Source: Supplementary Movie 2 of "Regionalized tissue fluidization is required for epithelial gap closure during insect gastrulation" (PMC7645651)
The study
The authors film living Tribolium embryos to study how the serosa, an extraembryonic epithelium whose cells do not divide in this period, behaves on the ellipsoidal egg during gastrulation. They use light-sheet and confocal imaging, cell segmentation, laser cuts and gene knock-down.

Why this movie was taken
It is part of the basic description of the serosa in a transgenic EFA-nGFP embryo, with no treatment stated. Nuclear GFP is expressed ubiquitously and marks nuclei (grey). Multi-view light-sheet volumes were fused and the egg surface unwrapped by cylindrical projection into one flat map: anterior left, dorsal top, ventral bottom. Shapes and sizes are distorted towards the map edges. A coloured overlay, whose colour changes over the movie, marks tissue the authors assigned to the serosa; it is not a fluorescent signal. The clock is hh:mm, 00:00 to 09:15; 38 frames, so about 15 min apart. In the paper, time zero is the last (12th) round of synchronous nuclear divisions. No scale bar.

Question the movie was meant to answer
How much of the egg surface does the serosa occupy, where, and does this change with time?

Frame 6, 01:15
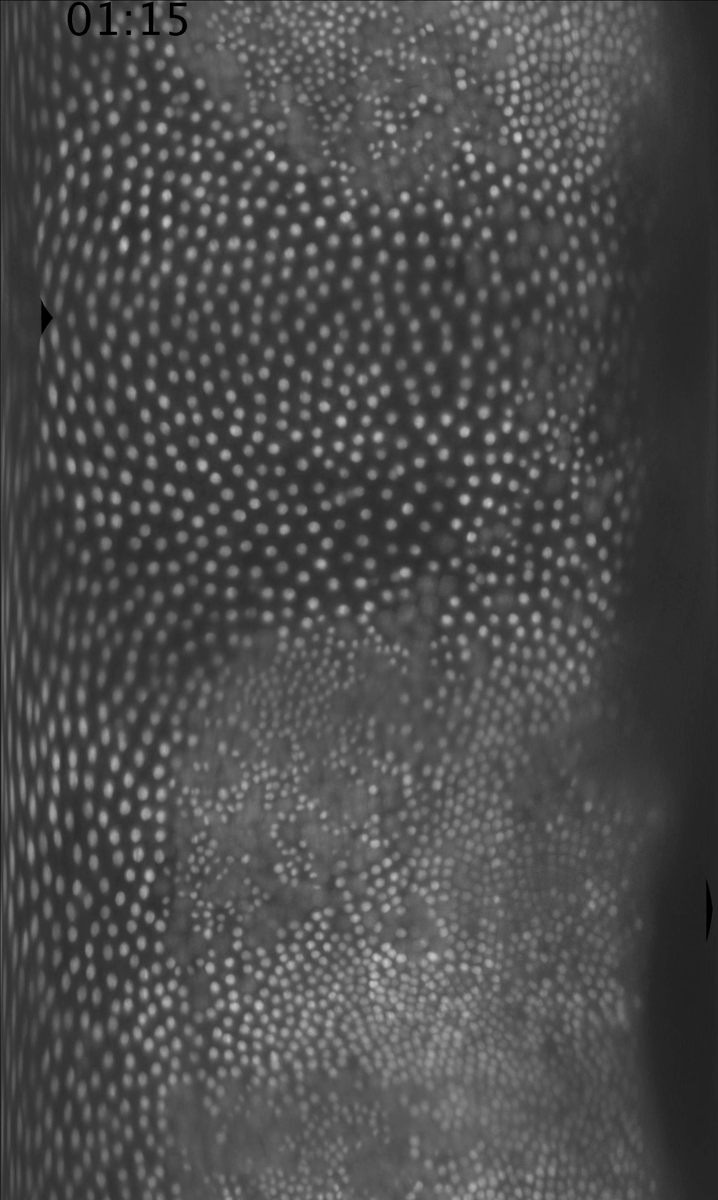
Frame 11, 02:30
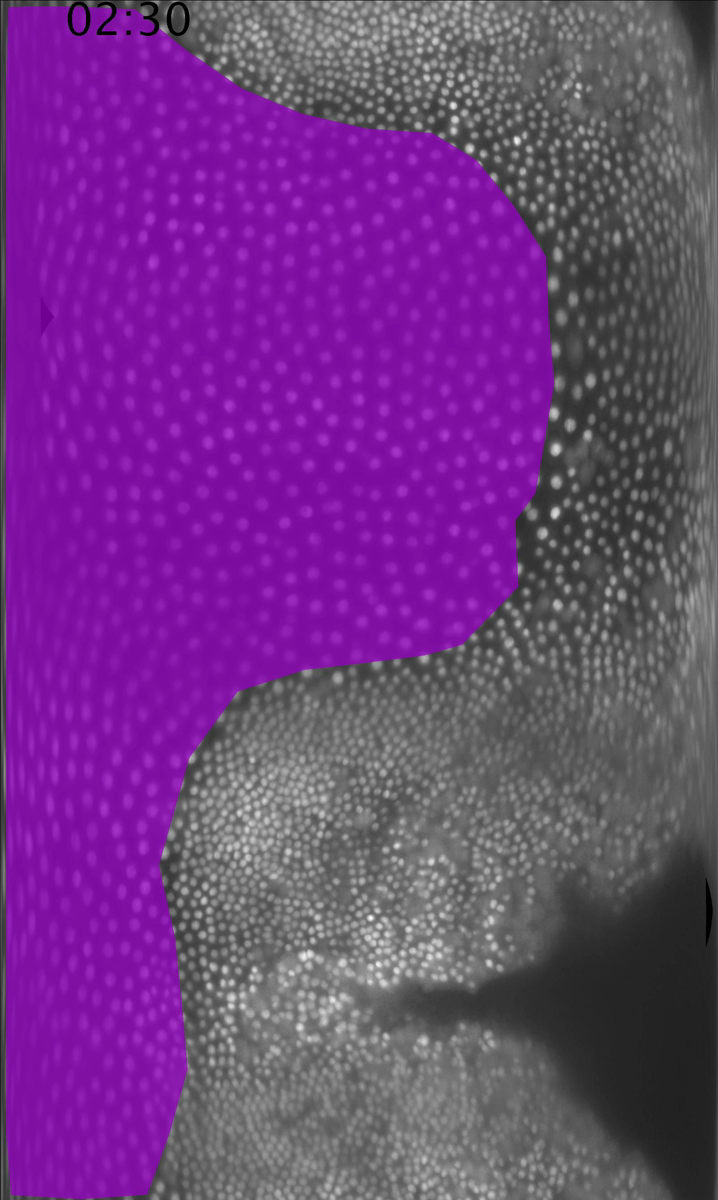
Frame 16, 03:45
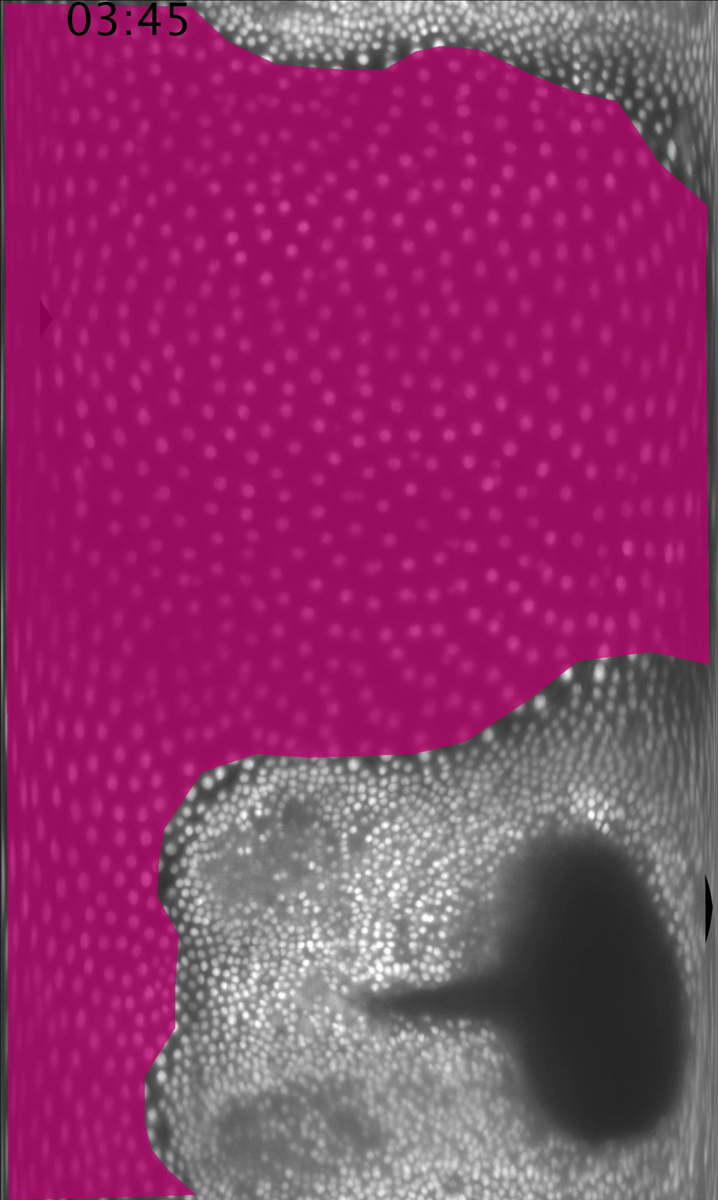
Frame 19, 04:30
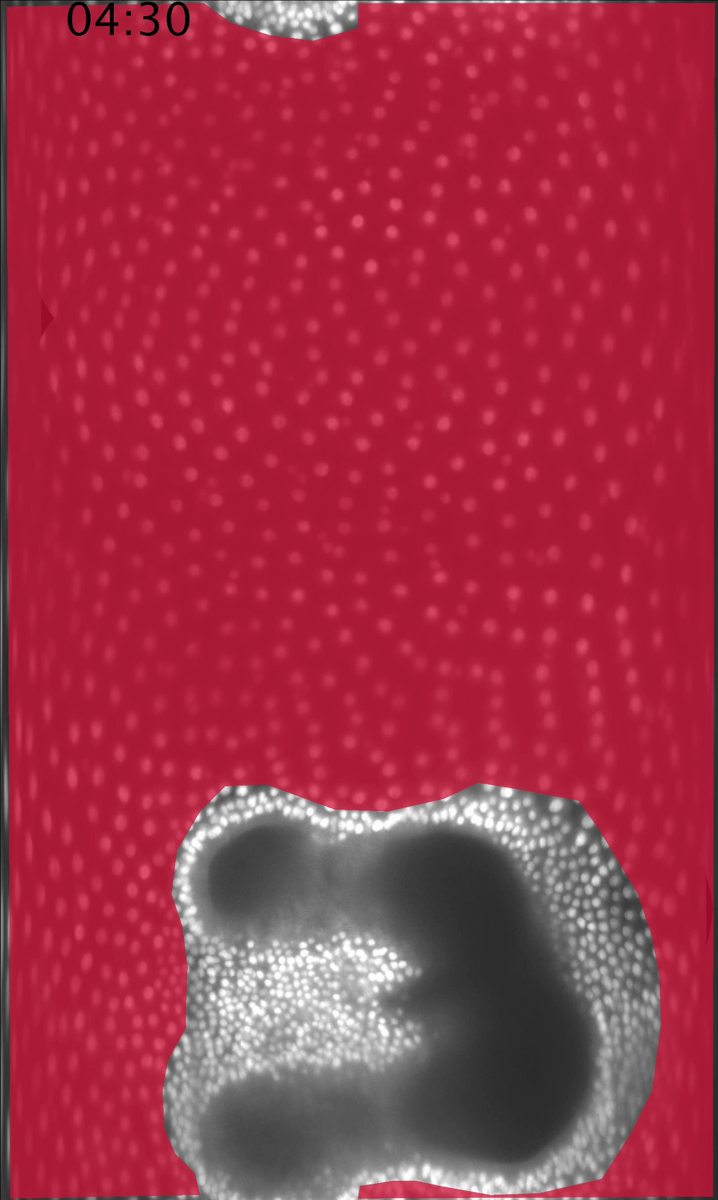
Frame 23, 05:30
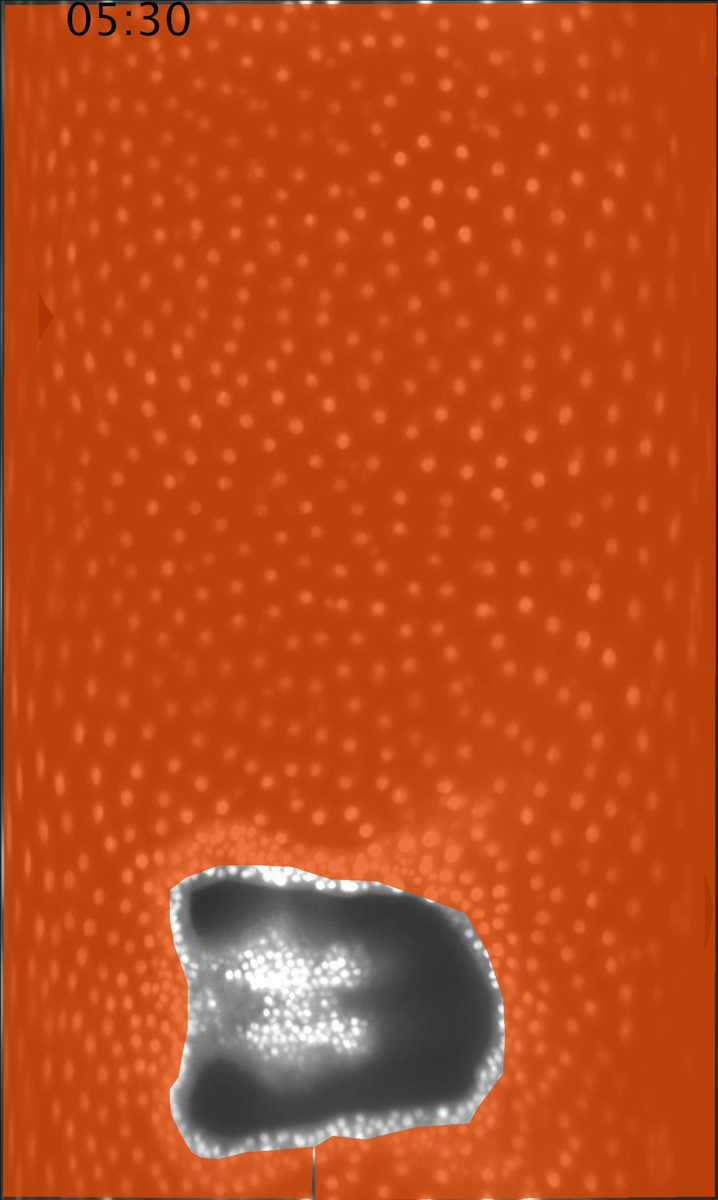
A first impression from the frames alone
The anterior-ventral border stays nearly fixed while the posterior rim travels most of the way. From 00:45 to about 07:00 the anterior-ventral border hardly moves, whereas the opposite edge passes over the posterior pole and runs forward. The last opening therefore lies over the anterior embryo, between the head lobes. Other work reports integrin-dependent attachment of the anterior blastoderm to the eggshell in Tribolium (PMC6794076). Such an anchor fits, but balanced forces or a stiffer anterior serosa could also hold the border. The border creeps backward only when the window is small, which could be release of an anchor or local pulling.

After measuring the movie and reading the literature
Beetle egg membrane closes against a near-fixed front
As the outer membrane of a beetle egg seals over the embryo, its front-underside edge barely moves and the cells beside it creep only slowly while the rear edge sweeps round the egg towards them, a pattern the source paper already plots and that earlier work links to integrin-based attachment to the eggshell.

No test of cause is available here: nothing in these movies breaks an attachment, cuts serosa ahead of the front edge or marks the eggshell. What follows is firm on movement and inferred on mechanism.

Seen: the serosa closes unevenly. In all 25 annotated frames from 00:45 to 07:30 the front-underside edge lies at 161-193 px of a 718 px map; between 04:30 and 08:30 the rear rim travels 412 px and the front 40 px. Nuclei agree. In frames 4-21 all 21 near-border nuclei followed throughout (of 28) stay within 10 px, and 605 of 618 linked anterior-ventral steps are under 4 px, against 56 of 775 latero-dorsally, where linking is poorer. Movie 3, a second embryo, gives 771 of 779 against 446 of 1,957. A Movie 6 kymograph shows the same fixed front.

Two measurements go against a strictly fixed front. In Movie 3, 59 of 60 tracked nuclei creep forward by more than 3 px, and in the main movie 29 of 32 do so in frames 16-24 while the drawn outline does not follow. The tissue is slow, not still. The overlay is hand-drawn, jittery and repeats two polygons.

Inferred: attachment to the vitelline envelope is the likeliest cause. A published study states that integrin-dependent anterior anchoring exists at this stage and appears as a static point, and the source paper lists attachment as a possible force. Balanced tension remains open. The oblique border also helps to place the closure, since Toll1 knock-down embryos, with a straight border, close posteriorly. The paper's cuts do not decide, because none lies ahead of the front edge.

The late backward creep looks like graded local pull. In the main movie none of 12 forward nuclei follows the border; in Movie 3, 10 of 20 forward and 12 of 15 near-border nuclei move back. The second figure is less clean, and release of the first rows cannot be excluded.

A possible extra is that the front edge swings forward and back as the head edge separates. It rests on one embryo, and nuclei farther forward swing forward equally, so I rate it low.

Novelty is low. Fig. 4c of the source paper plots cable outlines stacking on one anterior line while the rest sweeps in, and Figs 1, 2 and 3e agree. What is added here is step counts and the slow creep.

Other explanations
1. Balanced forces without an anchor (about 20%). For: nuclei creep forward, and in Movie 3 the near-border nuclei reverse in frames 29-33 after the embryo's head edge separates. Against: none decisive without a cut or knock-down.
2. Stiffer anterior serosa (about 5%). Not measured here; the paper compares dorsal with ventral serosa, and its ventral cuts are at the posterior rim.
3. Oblique starting border from dorsoventral patterning (a contributor to closure site, compatible with the anchor). For: Tc-Toll1 RNAi embryos have a straight border and close near the posterior pole (authors' review reply). It does not by itself explain slow cells.
4. Projection, drift or drawing artefact (about 5%). Against: arc correction and nuclear tracks in two embryos. The arc correction assumes the egg shape.
5. Cells flowing past a stationary outline (about 5%). Partly true at small scale: a slip of about 7 px forward in frames 16-24. It is far too small to account for the contrast with 412 px at the rear.

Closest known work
Nearest opened: PMC7645651 (source). Same: Fig. 4c plots the near-fixed anterior edge and mobile posterior edge. Left as new: only numbers, i.e. nuclear step counts and the slow forward creep.
PMC6794076 (opened, passages): integrin-mediated anterior anchoring, static anterior attachment point, serosal cells leaving the boundary anteriorly. Differs: no comparison of front and rear border displacement in the passages read.
PMC11274815 (opened, passages): anteriorly advancing ventral amniotic fold, with minor anterior and lateral folds. Differs: no border displacement found.
PMC6047830 (opened, passages): tissue tracking; no anchoring passage found.
Muenster et al., Nature 2019: not found in the open search and not opened; known only through the papers and review file that cite it.

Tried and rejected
Cells simply stationary: rejected; they creep forward (59 of 60, Movie 3). My earlier reading that forward cells stay put while only near-border cells retreat: rejected; both move about 4 px. Projection compression as the cause: not supported by the arc correction. Wholesale late release: not supported in the main movie (0 of 12 forward nuclei); in Movie 3, 10 of 20 moved back slightly, which weakens the point. Long dorsolateral and posterior tracks: too few survive (e.g. 2 of 18 and 0 of 63), so only single steps are compared. Tc-zen1 kymographs: no clean serosal border, no conclusion.

